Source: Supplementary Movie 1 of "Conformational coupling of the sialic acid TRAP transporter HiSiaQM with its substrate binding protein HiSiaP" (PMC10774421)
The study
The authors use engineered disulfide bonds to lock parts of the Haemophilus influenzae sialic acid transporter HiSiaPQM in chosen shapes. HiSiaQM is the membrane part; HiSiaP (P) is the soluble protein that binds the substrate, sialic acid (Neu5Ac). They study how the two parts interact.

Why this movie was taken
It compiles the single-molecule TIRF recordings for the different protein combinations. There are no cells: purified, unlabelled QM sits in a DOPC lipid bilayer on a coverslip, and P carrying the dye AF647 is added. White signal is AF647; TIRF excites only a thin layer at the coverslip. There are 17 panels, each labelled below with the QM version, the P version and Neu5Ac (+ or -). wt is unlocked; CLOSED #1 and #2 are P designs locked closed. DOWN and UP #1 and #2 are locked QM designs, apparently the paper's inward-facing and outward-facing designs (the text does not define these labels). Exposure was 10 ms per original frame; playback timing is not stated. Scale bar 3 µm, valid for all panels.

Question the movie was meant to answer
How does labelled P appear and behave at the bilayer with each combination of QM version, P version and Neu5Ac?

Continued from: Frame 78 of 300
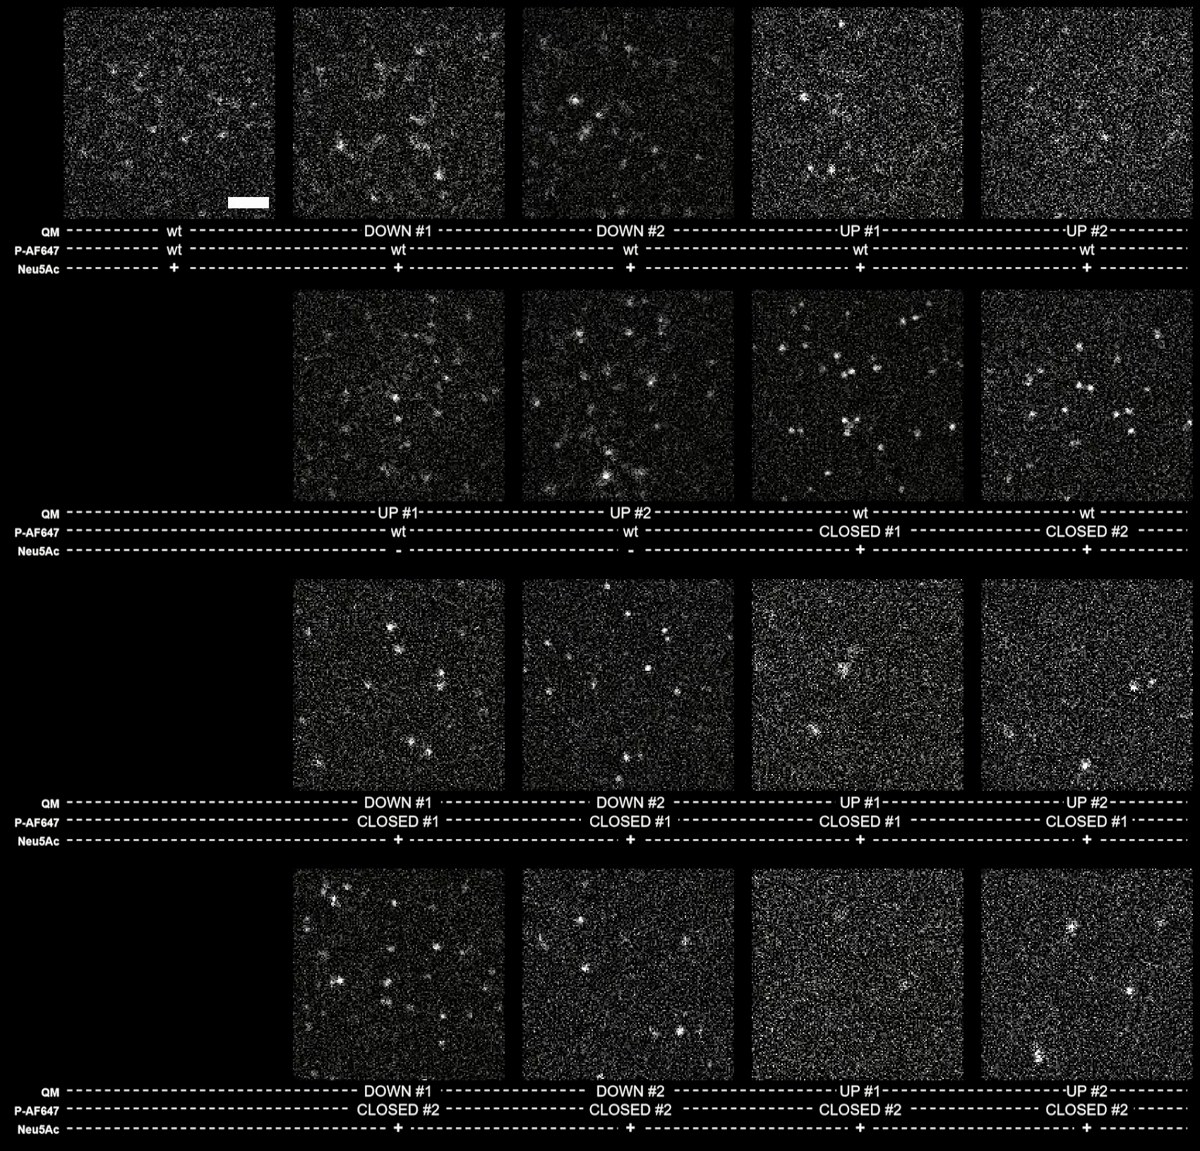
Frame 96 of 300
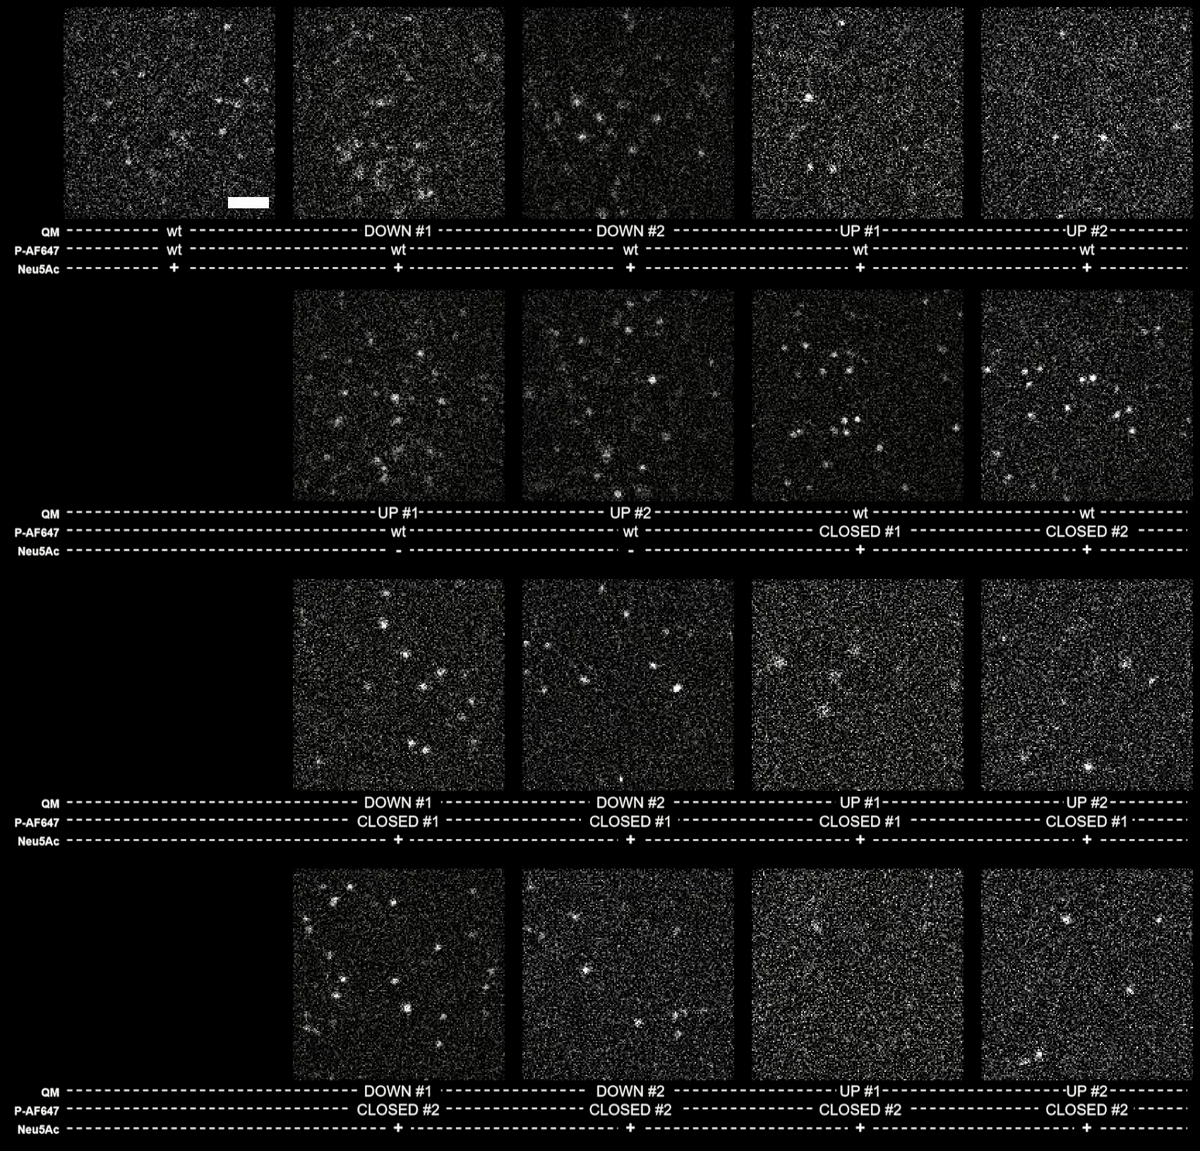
Open P can revisit UP QM repeatedly and sometimes stay. Without Neu5Ac, two UP #1 sites about 1.6 µm apart brighten at different times: both are bright early, then the upper one dims and recovers as the lower is lost and weakly returns. Rebinding, blinking or small movements could all do this. Over UP #2, one compact wt P holds its place throughout, which strengthens the case for docking without excluding sticking. The large deposit there fades to near background within this interval, so that material has bleached or come off.

Closed P on wt QM remains anchored, yet a CLOSED #2 pair appears to shift about half a micrometre while neighbours stay, as slowly mobile QM would allow. Over UP #2, the two CLOSED #1 signals that had converged move apart again beside a stationary third, so they were probably not bound together.

Sugar-loaded wt P over DOWN #1 loses its compact spots to scattered dim signals, whereas DOWN #2 keeps several. The UP #1 pair stays clearly separated, at 1.6–1.9 µm.

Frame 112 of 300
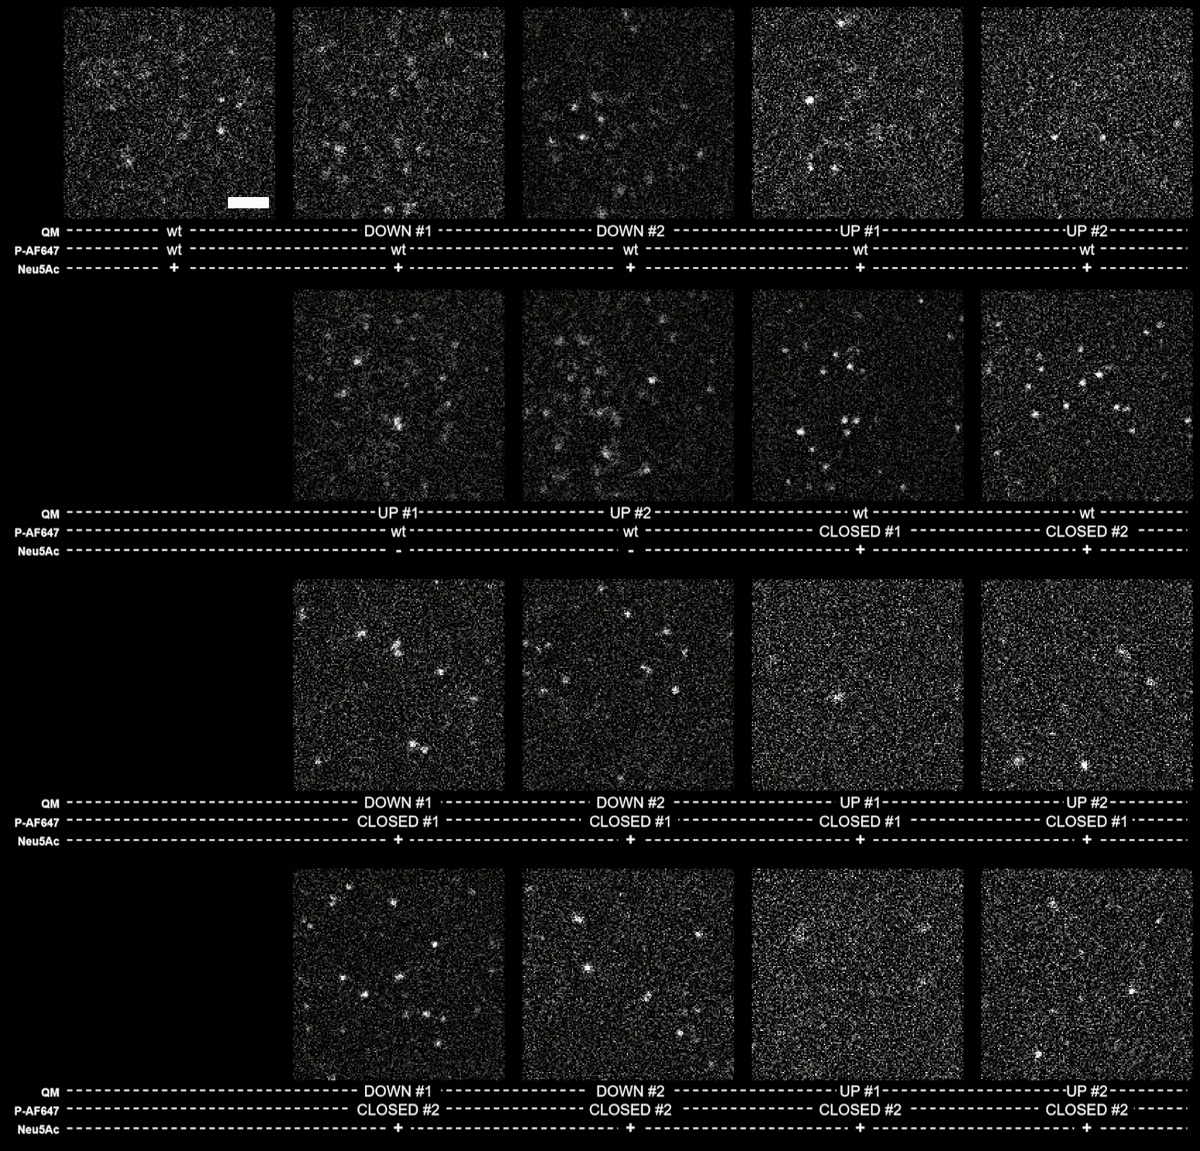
Closed P on wt QM now gives better evidence of riding a mobile partner. One tight CLOSED #2 pair widens from about 0.8 to 1.4 µm while several neighbours barely move, as two independently diffusing P–QM complexes would, though replacement could mimic it. The CLOSED #1 trio stays put, and another CLOSED #1 nearby brightens and persists.

Over DOWN #1, CLOSED #1 keeps a stable pair while upper spots rearrange, so long holding and turnover or movement still coexist. Over UP #1, two broad CLOSED #1 signals draw together and only one is clear at the end. Loose, mobile contact fits better than fixed docking, but I cannot tell overlap from loss.

Sugar-loaded wt P over UP #1 keeps four sites; its close pair remains about 1.8 µm apart. This present stillness favours adsorption or hindered mobility.

Without Neu5Ac, the compact wt P on UP #2 remains, while the lower UP #1 site brightens again late, consistent with repeated visits or blinking.

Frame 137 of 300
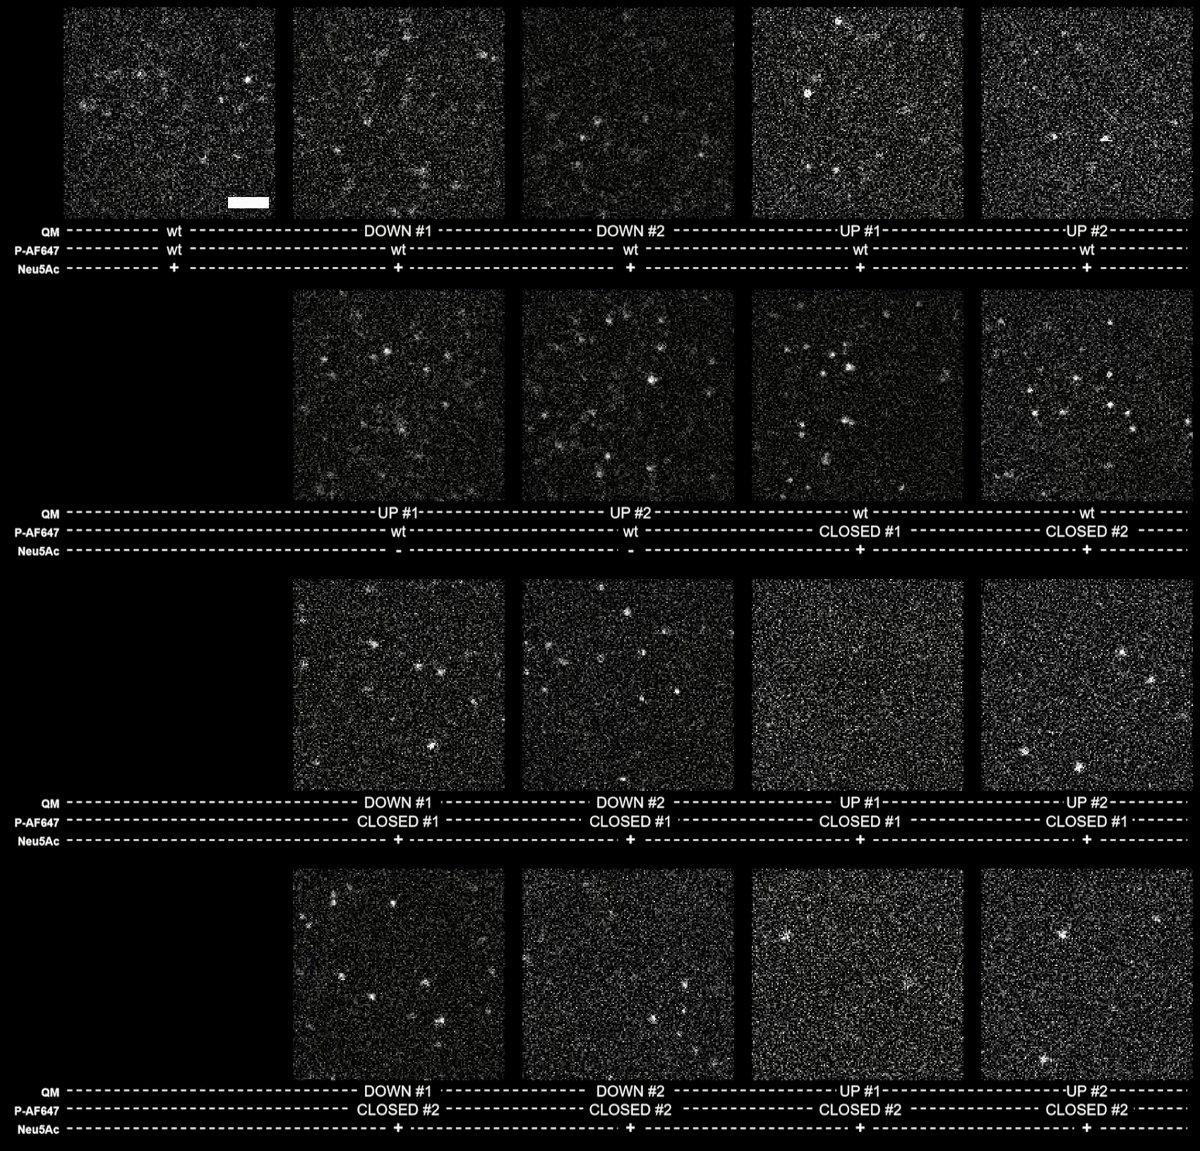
Closed P on wt QM goes on behaving like cargo on slowly mobile transporters. One tight CLOSED #2 pair separates further, from about 1.4 to 2.5 µm, and the pair next to it also opens while nearby molecules hardly move. This strengthens the case for independently diffusing P–QM complexes over glass adsorption. The long-lived CLOSED #1 trio now resolves as only two molecules, so its third member has released, bleached or merged with a neighbour. Over DOWN #1, CLOSED #1 likewise loses one of its stable pair late.

Over UP #1, CLOSED #1 shifts between sites and then vanishes, leaving the surface clear for the rest of the interval. CLOSED #2 keeps one wandering signal there throughout and gains a second late, so a rare closed P can stay on that surface for tens of frames. Over UP #2, all four CLOSED #1 molecules persist and a broad CLOSED #2 signal wanders about 2 µm. The stillest CLOSED #2 molecule there, in place since the first frame, is lost late, by release or bleaching.

Without Neu5Ac, the compact wt P on UP #2 stays while the lower UP #1 site fades quickly.

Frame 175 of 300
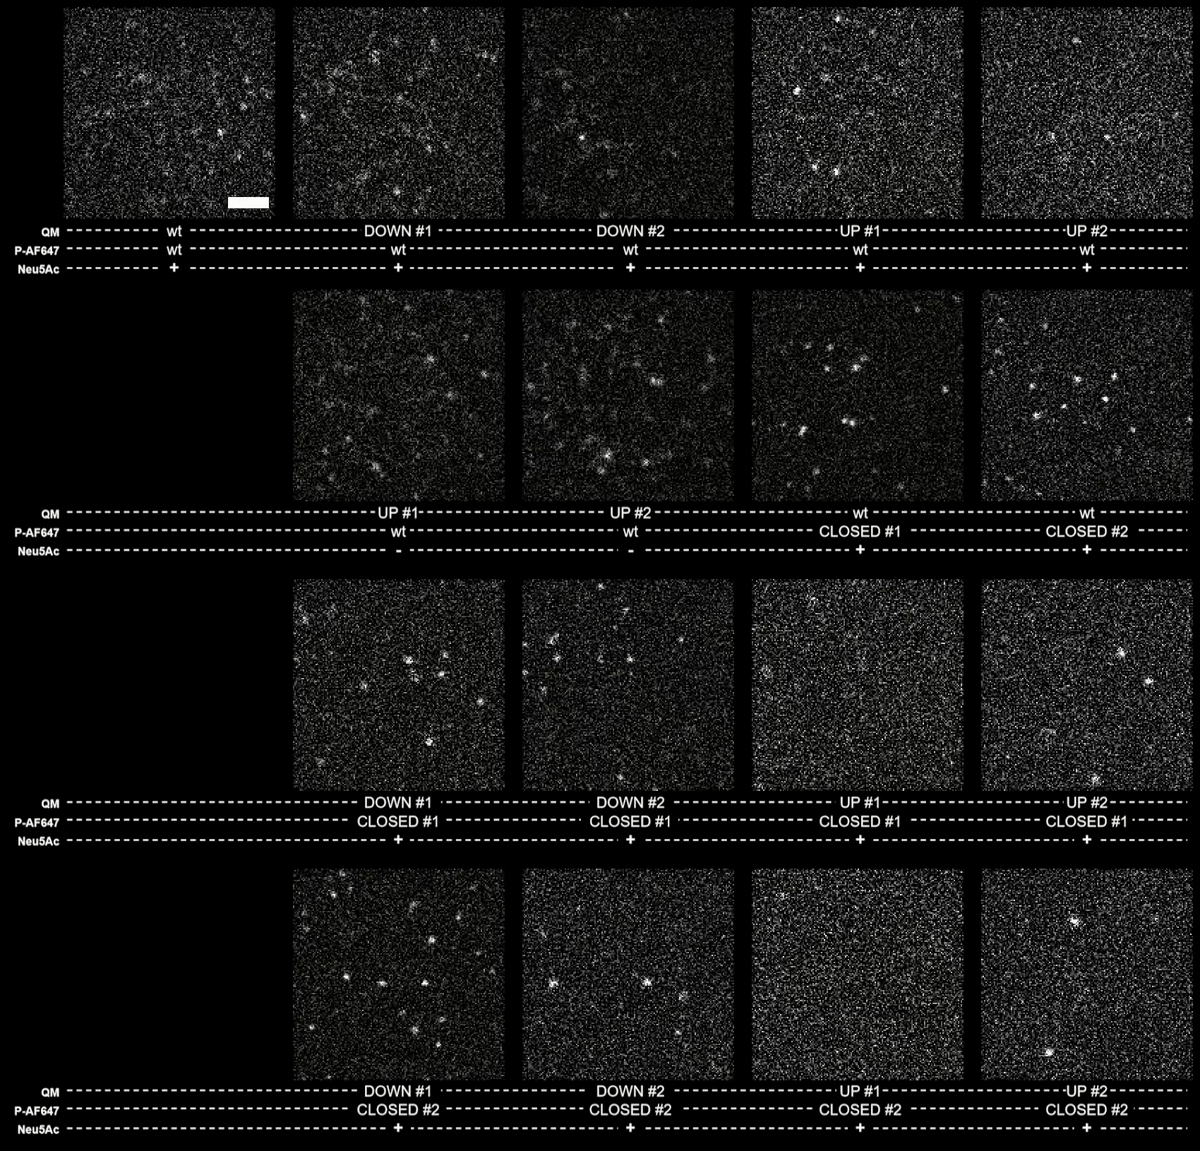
Closed P returns to UP #1 but does not accumulate there. CLOSED #1 leaves that surface clear at first; from about frame 157 two broad signals appear and later a third, and they stay in view while drifting, dim but present at the end. The CLOSED #2 signal drifts more than 2 µm and dims to a trace. Slow carriage along the bilayer would do this, though defocus could contribute to the dimness.

UP #2 holds its few closed P molecules longer, and some are mobile. The upper two CLOSED #1 molecules stay put, a lower one fades, and its neighbour and a bright CLOSED #2 each shift just over a micrometre. They are probably carried in the bilayer, on QM or lipid.

Over DOWN #1, CLOSED #1 gathers into a bright cluster that then spreads, as converging mobile complexes or new arrivals would. Closed P on wt QM keeps only about half of its sites over this longer interval, much like DOWN, while new spots replace many of the others.

Sugar-loaded wt P keeps two nearly fixed sites on UP #2, best explained by adsorption. On UP #1 one of four long-lived signals moves almost a micrometre, so adsorption cannot explain all of them. Without Neu5Ac, a few wt P sites on UP #2 persist amid turnover.

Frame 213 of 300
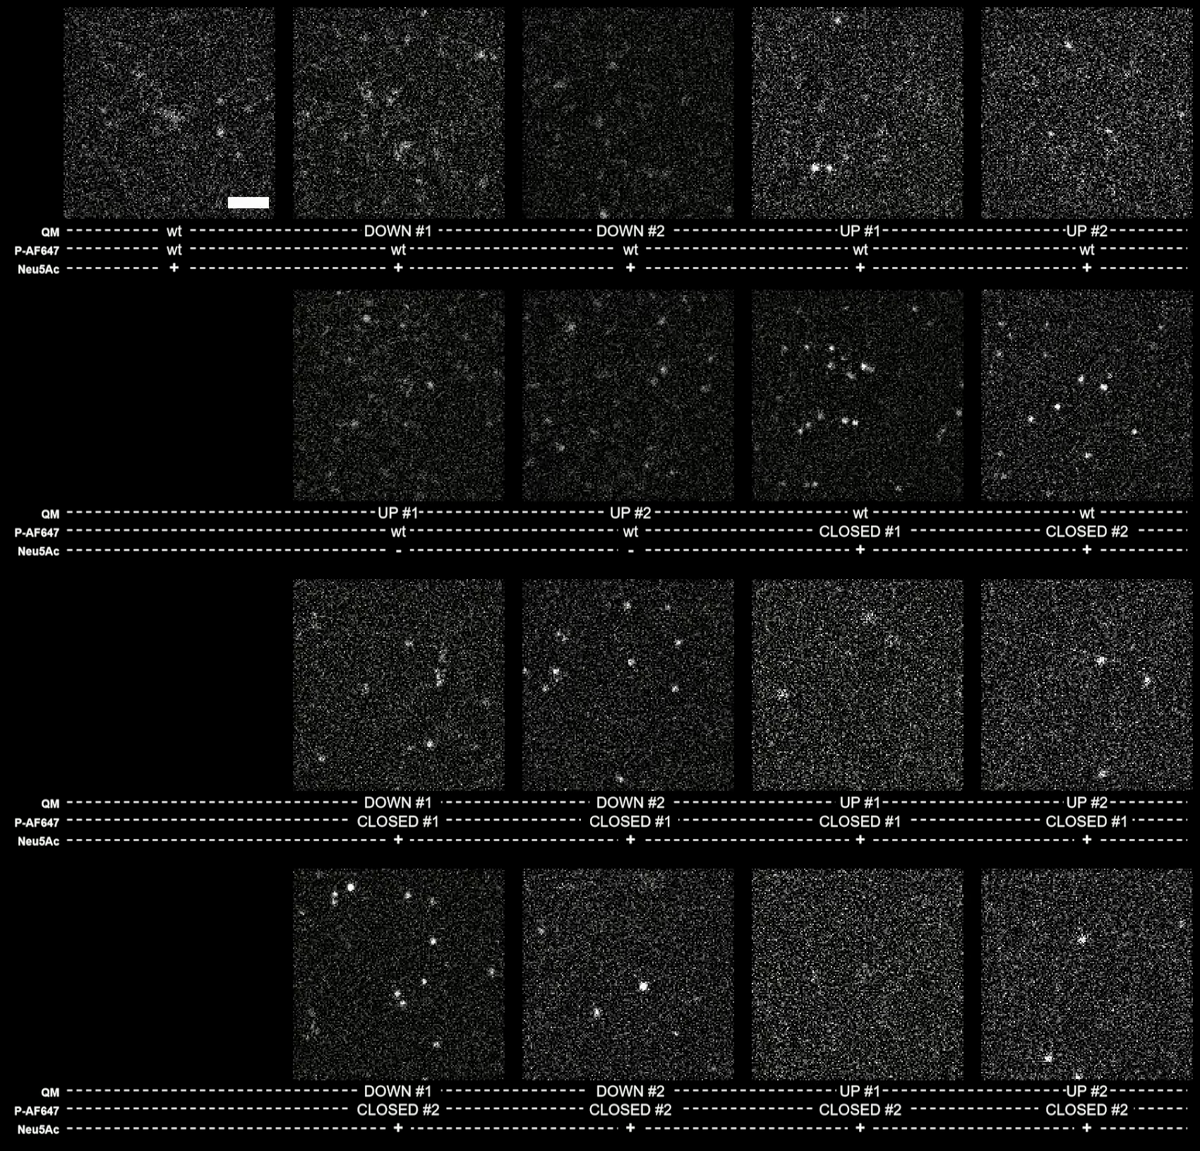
Closed P on UP #2 now looks mobile rather than fixed. One of the two upper CLOSED #1 molecules I described as staying put moves about 1.6 µm while its neighbour barely shifts, and a CLOSED #2 molecule travels over a micrometre. This suggests diffusion in the bilayer, on QM or lipid. Sugar-loaded wt P on UP #1 also moves: its close pair nearly merges, then separates to about 1 µm, so adsorption cannot hold both. Another long-lived signal there is lost early, by release or bleaching.

On UP #1, CLOSED #1 is rare but not fleeting: one broad signal wanders for the whole interval, and a second settles at one site from about frame 200. CLOSED #2 is almost absent.

On wt and DOWN QM alike, about half of the closed P sites are still occupied after these 38 frames. The bright CLOSED #1 cluster on DOWN #1 is lost midway, while DOWN #2 gains compact spots; on wt QM, new molecules keep the population larger.

Without Neu5Ac, a wt P site on UP #2 that has been occupied through many intervals brightens for several frames and then dims, as a second molecule joining a recurrent site, or clustering, would do.

